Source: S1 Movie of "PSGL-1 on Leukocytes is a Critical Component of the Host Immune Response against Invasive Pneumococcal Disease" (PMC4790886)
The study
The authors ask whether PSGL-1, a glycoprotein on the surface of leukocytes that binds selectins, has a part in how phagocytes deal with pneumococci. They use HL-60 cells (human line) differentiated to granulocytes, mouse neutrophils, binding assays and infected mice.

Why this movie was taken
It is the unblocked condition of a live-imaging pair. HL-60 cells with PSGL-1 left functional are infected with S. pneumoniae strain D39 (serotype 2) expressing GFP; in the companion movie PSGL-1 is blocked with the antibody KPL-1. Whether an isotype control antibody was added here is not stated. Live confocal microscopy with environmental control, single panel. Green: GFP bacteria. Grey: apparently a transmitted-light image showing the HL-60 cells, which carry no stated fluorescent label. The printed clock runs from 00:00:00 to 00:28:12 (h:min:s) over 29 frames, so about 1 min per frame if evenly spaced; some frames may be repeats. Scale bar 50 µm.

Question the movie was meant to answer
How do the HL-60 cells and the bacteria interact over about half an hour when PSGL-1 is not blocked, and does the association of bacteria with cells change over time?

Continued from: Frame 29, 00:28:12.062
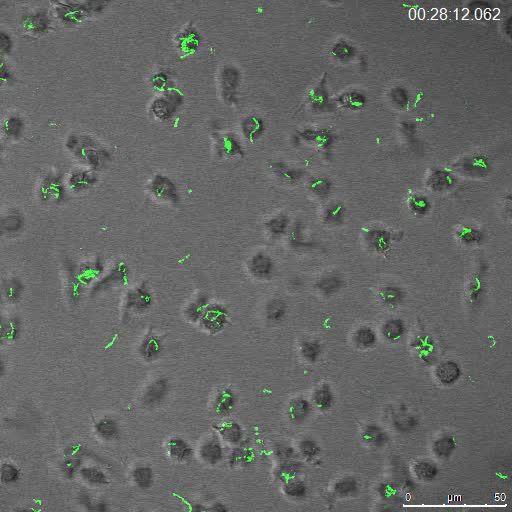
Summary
Neutrophil-like HL-60 cells collect non-motile pneumococcal chains by crawling onto them, holding them and folding them as the cortex spreads and contracts. At clock zero, chains already touch some cells, but many cells are GFP-free. Over the first 5 min, cells probe and cross the substrate while visible GFP falls by more than a third and unlabelled filaments show in transmitted light. Visible GFP then climbs about sixfold to a plateau from 11 to 23 min and halves by 28 min, while the cells' contrast turns from bright to dark. Much of this rise and fall is therefore probably focal drift. Individual cells tell more. At left of centre, one moves onto a chain from 10 to 13 min and ends with looped GFP mostly within it. Nearby, a free looped chain lies undisturbed from 10 to 17 min, reaches a cell by 19 min and is probably folded into dense cargo by 22 min. From 20 min, coils open and re-form and some loads are dropped, so gathering is reversible. The movie shows capture and handling but neither sealed phagosomes nor killing.

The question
The movie answers it partly. With PSGL-1 unblocked, HL-60 cells repeatedly acquire chains, as at 10–13, 14–16 and 17–22 min and in the jutting chain drawn inward by 28 min. A population-wide rise is less certain. The share of visible GFP within cell outlines goes from about 0.4 at 10 min to roughly 0.7–0.85 at 28 min, depending on how outlines are drawn. But it was already about 0.7 at 5 min, when many chains were out of the section, and the absolute amount on cells falls after 22 min. Binding cannot be separated from engulfment. In the KPL-1 movie, cells also catch and coil some chains, and at 10–15 min the share within outlines is similar. Fewer bacteria are visible at its peak, and almost none on or off cells by 28 min. It starts nearly without visible bacteria and drifts in focus the same way, so the pair alone does not measure PSGL-1's contribution; matched supply, focus and an isotype control are needed.

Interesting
1. Many chains are only partly fluorescent. At 4–7 min, GFP segments continue as thin, unlabelled filaments, and some filaments show no GFP. In a stationary chain, an unlabelled length lights up by 7 min. The confocal section is the likely cause, so GFP-free cells may not be bacteria-free. I am fairly sure; z-stacks with a capsule or DNA stain would test it.

2. Cells fold long chains, then let them open. The upper-centre coil opened at 20 min and re-formed by 22 min. Chains nearly as long as a cell may resist cup closure; in macrophages, filament uptake depends on attachment at the pole (PMC11410268). The reversibility is fairly clear, but the cause is a guess; compare short and long chains, using an outside-only antibody and an actin reporter.

3. A large round cell at lower right stays put and GFP-free throughout, even with a chain at its edge at 14 min. Yet another nearly stationary cell, above and left of centre, builds a dense clump between 5 and 13 min and still holds one at 28 min, so lack of crawling is not the whole reason. The empty cell may be poorly differentiated, dying or low in receptors. The contrast is clear and the cause unknown; live imaging with viability dye, CD11b and non-blocking PSGL-1 labelling could distinguish these.

